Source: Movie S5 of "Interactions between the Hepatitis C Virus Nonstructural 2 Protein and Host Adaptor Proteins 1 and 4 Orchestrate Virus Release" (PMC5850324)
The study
The authors ask how HCV proteins use host adaptor protein complexes, which sort cargo into vesicles inside cells, during late steps of infection. They work in cultured human hepatoma cells (Huh7.5) and use binding assays, gene depletion, viral mutants, inhibitors and live imaging.

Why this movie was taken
It belongs to a set of live fluorescence movies that follow viral core protein together with the adaptor AP-4, for normal and mutant virus. Here the virus has its NS2 gene deleted. Green is core carrying a tetracysteine tag (TC-core), labelled with the biarsenical dye FlAsH; red is AP-4 fused to mCherry. It is a single small two-colour crop (77 by 94 pixels, 48 frames) with no printed clock or scale bar. Imaging of such cells was done about 72 h after infection; the frame interval and pixel size are not given in the main text.

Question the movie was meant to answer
When the virus lacks NS2, where does the core signal lie relative to the AP-4 signal, and how do the two behave over time?

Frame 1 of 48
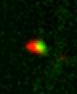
Hepatitis C core protein builds the viral capsid. After synthesis at the ER it collects on lipid droplets, then moves to ER sites where it packages RNA and buds with the envelope proteins. In earlier work, NS2 helps bring the envelope proteins and the replication machinery together for this step, and viruses lacking it make little or no infectious particle. AP-4 is a host adaptor that coats vesicles at the trans-Golgi network without clathrin and selects cargo by short sorting motifs in their tails. Core lies on the cytosolic side until budding, so a viral or host partner could link it to AP-4; NS2 is a candidate. Deleting NS2 tests whether core and AP-4 still share a carrier and travel together.

At the start, one AP-4 structure and one core focus sit side by side, their centres offset and their signals mixed only where they meet. Core is therefore next to AP-4 rather than spread through it. This could be core docked on one side of an AP-4 compartment, or two separate bodies, such as a core-coated droplet beside a Golgi-derived carrier, closer than the microscope can resolve. Movement between the two colour exposures could also create the offset. One frame cannot show attachment; whether they stay paired or part will be more telling.

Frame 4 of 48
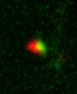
Core and AP-4 stay side by side and hardly move, with core on the same flank of the AP-4 structure in all four frames. This weakens one idea from the first note: movement between the two colour exposures should give an offset that varies with motion, but here the offset holds while the pair is nearly still. A fixed misalignment of the two channels could still produce it.

The lack of travel suggests that neither body is being hauled along a microtubule at this moment. Both could be tethered, for example core on a lipid droplet or ER site and AP-4 on a Golgi-derived membrane, or they could be paused between runs. Staying adjacent while stationary does not show that they are bound, because two separately anchored neighbours would look the same. If one moves, whether the other follows will be a better test of a link without NS2.

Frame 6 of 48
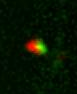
Core and AP-4 stay put as a side-by-side pair, and core shows no real rearrangement. The core focus looks a little more slanted, and its far edge reaches slightly further from AP-4 at frame 5, but that edge draws partly back at frame 6. Core's length hardly changes and its centre shifts by only a small fraction of its own width. Changes this small and this inconsistent are hard to tell from noise in the core signal.

The distance between the two centres is still nearly the same as at the start, so core is neither settling onto AP-4 nor leaving it. Core sitting on an anchored droplet or ER site next to an AP-4 membrane would look like this, and so would two labels on one body seen with a channel offset. Nothing here yet shows directed transport, or tells whether the remaining contact is a physical link.

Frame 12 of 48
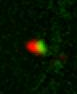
Core stays on the same side of AP-4 with no net travel. Its slanted band looks more compact at frame 8 and more upright at frame 12, but its centre and length scatter little around steady values, so most of this is probably noise and not a body turning in place. Core is, however, beginning to dim: from frame 10 it holds roughly six sevenths of its starting signal, while AP-4 has lost almost nothing. FlAsH bleaching or a small depth difference between the two bodies could do this.

A much fainter AP-4 spot nearby also has a dim core patch beside it, and there core lies on a different side. If these two are a pair, a fixed channel shift cannot explain both offsets, which favours real side-by-side placement in the main pair; but the patch lies within a weak, patchy core haze and could be an unrelated neighbour. Without NS2, core can thus remain close to AP-4 without spreading through it, but whether they are linked or would travel together is still untested.

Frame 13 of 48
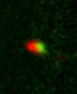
Core and AP-4 remain a stationary, side-by-side pair. In this single step core looks less upright and slants again, its lower end tapering along AP-4's flank, and its centre sits very slightly closer to AP-4, while AP-4 keeps its place and outline. That is no larger than the scatter over the earlier frames, so it shows neither core being recruited onto AP-4 nor a body turning beside it.

The faint AP-4 spot nearby persists, and the core patch beside it is weak but still above background, in the same place as before. That patch therefore still counts modestly against a fixed channel shift as the full cause of the main offset. Whether core and AP-4 are linked remains untested.

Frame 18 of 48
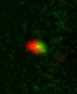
Core and AP-4 hold their side-by-side arrangement without net travel, but both labels are now slowly fading. By frame 18 core is down to about three quarters of its starting signal and AP-4 to about nine tenths. Fading of the two together fits a slow loss of focus or bleaching of both dyes; core leaving the site would not explain AP-4 dimming, although the steeper loss of core leaves room for some.

At frame 18 the mixed signal looks concentrated in a small bright patch where they meet. The two centres are no closer than before and AP-4 has not widened toward core, so this is not evidence of closer contact. Near the faint second AP-4 spot the dim core patch is present through frame 17 and drops out at frame 18, which is too close to background to interpret. This interval still does not test whether core and AP-4 are attached.

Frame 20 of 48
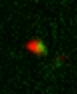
Core continues to fade beside an AP-4 that holds its place and fades more slowly. Within two frames core falls from nearly three quarters to under two thirds of its starting signal, its band looking narrower with its lower end trailing away, while AP-4 slips by only a few per cent. The bright mixed patch of frame 18 is gone. Because this continues a slide already under way, core's dimming is probably not a momentary flicker. Loss of focus, FlAsH bleaching and slow loss of core from the site remain open, and AP-4's slower decline favours an optical cause for at least part of it.

The dim core patch is visible again beside the faint AP-4 spot in frames 19 and 20, on about the same side as before, so its gap at frame 18 was brief and may be noise. Without NS2, core still lies next to AP-4, with no shared travel to test a link.

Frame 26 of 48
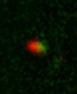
Core and AP-4 stay together without travelling, and both go on fading. Core hovers around six tenths of its starting signal through frame 25 and is at about half at frame 26, where it looks patchy; AP-4 is now at about three quarters. The band looks compact at frame 23 and slanted in frames 24 and 25, but core has not regained the signal it lost by frame 20, so that drop was not a passing dip. As core dims, its outline also becomes less reliable, so these shapes say little about a body turning or bobbing.

Parallel fading of both labels fits a gradual focus drift, dye bleaching or both better than core alone being released. A little more core signal seems to mix into AP-4's near side at frame 26, but the centres are as far apart as before. The persistent neighbourhood without NS2 would fit either a loose tether or two bodies anchored side by side, and with no shared run these remain indistinguishable.

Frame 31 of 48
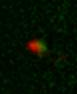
AP-4 and core remain a stationary, side-by-side pair while the fading of both speeds up. Core is briefly a fuller band at frame 27, then drops to just over a third of its starting signal by frames 30 and 31, when little shows beyond the mixed zone. AP-4 falls to about six tenths, and the faint AP-4 spot and its core patch weaken as well. The core focus is also somewhat broader than before.

Four separate signals weakening together, with core broadening, favour the focal plane slowly leaving this part of the cell, with dye bleaching possibly added. Core merging into AP-4 is not needed to explain the narrow core at frame 30, because the loss is in its total signal and its centre does not move inward. Release of some core is not excluded, but it would not dim AP-4. Without shared travel, proximity still cannot be told from attachment.

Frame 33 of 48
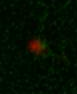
AP-4 and core drop sharply together at frame 33, the low point of a fading that has run for many frames. At frame 32 AP-4 still has about six tenths of its starting signal and core about a third, in the usual arrangement. One frame later AP-4 is at four tenths, rounder and softer-edged, and core is a small faint patch on the same flank at less than a fifth of its starting signal. The faint AP-4 spot and its core patch nearly vanish at the same moment.

A sudden loss in every structure at once, with AP-4 blurring, fits the focal plane moving away much better than bleaching, core being released or AP-4 coat leaving its membrane. The earlier joint fading was probably in part the same focus loss at a slower rate. Because the whole field seems to dim, this is not a sign that core and AP-4 move as a unit. Whether all the signals return will help decide.

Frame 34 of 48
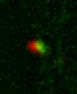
Core returns strongly while AP-4 comes back only part way, and the pair keeps its side-by-side arrangement. Core is again a full slanted band along the same flank, with about three quarters of its starting signal, twice what it had at frame 32. AP-4 merely regains its frame 32 level, about six tenths. The faint neighbours do the same: the dim core patch is back, while the faint AP-4 spot is still weak.

A return this fast, in two separate places, means that most of core's long decline was not loss of core or bleaching; a refocus of the microscope is the likely cause. If AP-4 is exposed before core in each frame, a refocus falling between the two exposures would restore core first, and AP-4 should then recover in the next frame. Core being newly recruited to AP-4 is much less likely, since the distant patch rises too. Without NS2, core is still AP-4's neighbour, and no transport yet tests whether they are linked.

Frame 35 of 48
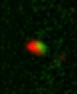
AP-4 now recovers too, one frame after core, so the pair is back to its usual look without having moved. AP-4 jumps from about six tenths to nearly nine tenths of its starting signal and regains a sharp outline, and the faint AP-4 spot doubles at the same step. Core slips back somewhat, its band shorter and dimmer on the same flank.

The same order, core first and AP-4 one frame later, at both the main pair and the faint neighbours, points to a refocus that fell between the two colour exposures. It is not a sign of a tilting pair or of more AP-4 coat joining the membrane. Most of AP-4's earlier fading has reversed, so little of it was bleaching; core's remaining deficit of about a third leaves room for FlAsH bleaching or some real loss. The offset between core and AP-4 is the same as before the focus loss, so the arrangement survived it. Without NS2, core remains beside AP-4, still mostly outside it.

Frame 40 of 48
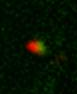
Core and AP-4 are still a stationary pair, and after the refocus both begin to fade slowly again. AP-4 slips from about 86 to 80 per cent of its starting signal between frames 36 and 40, and core swings between about 70 and just over 50 per cent, lowest at frame 40. The core band looks slanted at frame 36, more upright at frames 37 and 38 and compact at frame 39, but without a consistent direction and hardly beyond what noise in so weak a signal would give.

A renewed joint decline fits the focus drifting once more, with some bleaching of core. The dim core at frame 40, much of it in the mixed zone, does not show core leaving or entering the AP-4 compartment, since the distance between their centres is unchanged. Without NS2, core remains beside AP-4 in this example, but the lack of shared travel could reflect a lost link to transport or just two anchored neighbours.

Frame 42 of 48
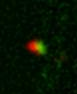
Core brightens abruptly beside an AP-4 that does not change. At frame 41 core is a small, dim patch high on AP-4's flank with under half of its starting signal; one frame later it is a bright slanted band with about three quarters. AP-4's position and total signal stay the same across this step, at about eight tenths, although the near side looks more mixed under the brighter core.

Core rising while AP-4 holds is how the recovery at frame 34 began, so another, smaller refocus between the two colour exposures is the best guess; new core arriving at the site within one frame is possible but less likely. Core this strong so late limits how much FlAsH has bleached to roughly a quarter. Most of core still lies clear of AP-4's bright centre, and with no shared run a physical link is still untested.

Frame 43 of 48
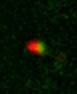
AP-4 and core stay together without travelling, and AP-4 now brightens one frame after core did. AP-4 rises from just under eight tenths to almost nine tenths of its starting signal, while core falls back to about six tenths, a shorter and more upright patch on the same flank.

This is the order seen at frames 34 and 35: core up first, AP-4 up next. A small refocus between the two colour exposures would produce it again, so two bodies rocking through different depths is not needed. The faint neighbours are too weak at this step to confirm it, and core's fall is within its usual scatter. The apparent extra overlap comes from AP-4 brightening and core dimming; their centres stay as far apart as before, so core is not entering the AP-4 compartment. Without NS2, core remains beside AP-4, and still no shared run tests attachment.

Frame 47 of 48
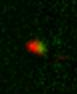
Core and AP-4 continue as a stationary side-by-side pair, with neither carried off nor separated. Core is a bright slanted band at frame 44 and dims in an uneven way to about half of its starting signal at frame 47, while AP-4 slips only slightly. This slow joint decline again fits focus drift with some bleaching of core.

Across nearly the whole movie, core in this virus lacking NS2 stays beside AP-4 with only partial overlap and no shared run. That would fit core held on a droplet or ER site next to a Golgi-derived membrane. In earlier live imaging, large core-bearing droplets did not move, and NS2 mutants that bind NS3 poorly left core on droplets and formed fewer of the mobile core particles [PMC3197604]. But no droplet or ER marker is shown here, and one immobile pair cannot show that losing NS2 caused this; comparison with many pairs in normal virus is needed.

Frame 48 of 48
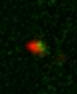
Core and AP-4 finish the movie still side by side and unmoved. In this last step core's brightest part lies toward the upper end of the contact with AP-4, with a weaker tail slanting down and away, while AP-4 keeps its centre. Both signals are slightly weaker. That is within the earlier scatter, so it shows neither core entering the AP-4 compartment nor leaving it.

Over 48 frames, core without NS2 thus stays next to AP-4, its centre always the same distance out on the same flank. The two are probably separate bodies, perhaps a core-bearing droplet or ER site beside a Golgi-derived membrane, although a channel offset could exaggerate the gap. AP-4 itself never travelled here, and the frame interval is unknown, so this pair cannot show whether NS2 is needed for core to ride with AP-4.

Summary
HCV core builds the capsid, gathering on lipid droplets and moving to ER sites where particles bud. AP-4 selects cargo for vesicles at the trans-Golgi network. NS2 helps assemble particles in normal virus and is missing here, so the movie tests whether core and AP-4 still associate and travel together.

One core focus sits against one AP-4 structure from frame 1 to frame 48, always on the same flank, with the distance between their centres nearly constant. Neither travels, although the frame interval is unknown. The main change is in brightness. Both labels fade from about frame 10 to frame 32, core to about a third and AP-4 to about six tenths of the start, and both drop again at frame 33. Core then returns to about three quarters at frame 34 and AP-4 to nearly nine tenths at frame 35; the faint neighbouring signals recover in the same order. A slow focus drift followed by a refocus between the two colour exposures explains this best. A smaller repeat, core at frame 42 and AP-4 at frame 43, is probably the same. Core ends at just under half of its start and AP-4 at about three quarters, which could be focus, bleaching or some real loss. The pair is probably two anchored bodies, perhaps a core-bearing droplet or ER site beside a Golgi-derived membrane.

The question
The movie answers partly. Without NS2, core lies beside AP-4 with partial overlap, as frames 1, 13, 35 and 48 show, and the arrangement lasts the whole movie. About a third of the core signal falls within AP-4's brighter half, some of it through optical blur. A dim core patch lies on a different side of the faint AP-4 spot, and in companion movies the two labels lie closer together, so a fixed channel offset is unlikely to be the whole cause of the gap. Over time the two stay together without any shared run.

The movie does not show whether they are physically linked, or whether losing NS2 stops shared transport. AP-4 itself never travels, and only one clear pair is visible. Of the two companion movies of normal virus with AP-4, one pair runs far with both labels and the other only creeps, so one still pair is not by itself abnormal. Tracks of many pairs from both viruses are needed.

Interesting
A still core focus is what earlier work would lead one to expect. Large core-bearing droplets did not move, and NS2 mutants that bind NS3 poorly left core on droplets and made fewer mobile core particles [PMC3197604]. This focus could be such trapped core, but I have low confidence without a droplet marker. Imaging many core foci with lipid-droplet and ER markers, with and without NS2, would test it.

The pair keeps its place relative to the faint neighbouring AP-4 spot whenever that spot is visible. This argues against a tracked crop hiding travel and suggests anchoring, possibly at a membrane contact. I am fairly sure of the immobility, but contact is a guess. Correlative electron microscopy could look for it, and nocodazole could show whether pairs in general depend on microtubules.

A dim core patch stays beside that faint AP-4 spot through most of the movie, clearest when early frames are averaged, and fades and returns with focus. It may be a second neighbouring pair, but it lies within a patchy core haze, so my confidence is low. Volume imaging of many AP-4 spots, with untagged-core and randomised-position controls, would test it. The changing outline of the main core focus (frames 12, 37 and 43) is hardly beyond noise, so I would not read it as core turning or jostling without brighter, faster imaging.

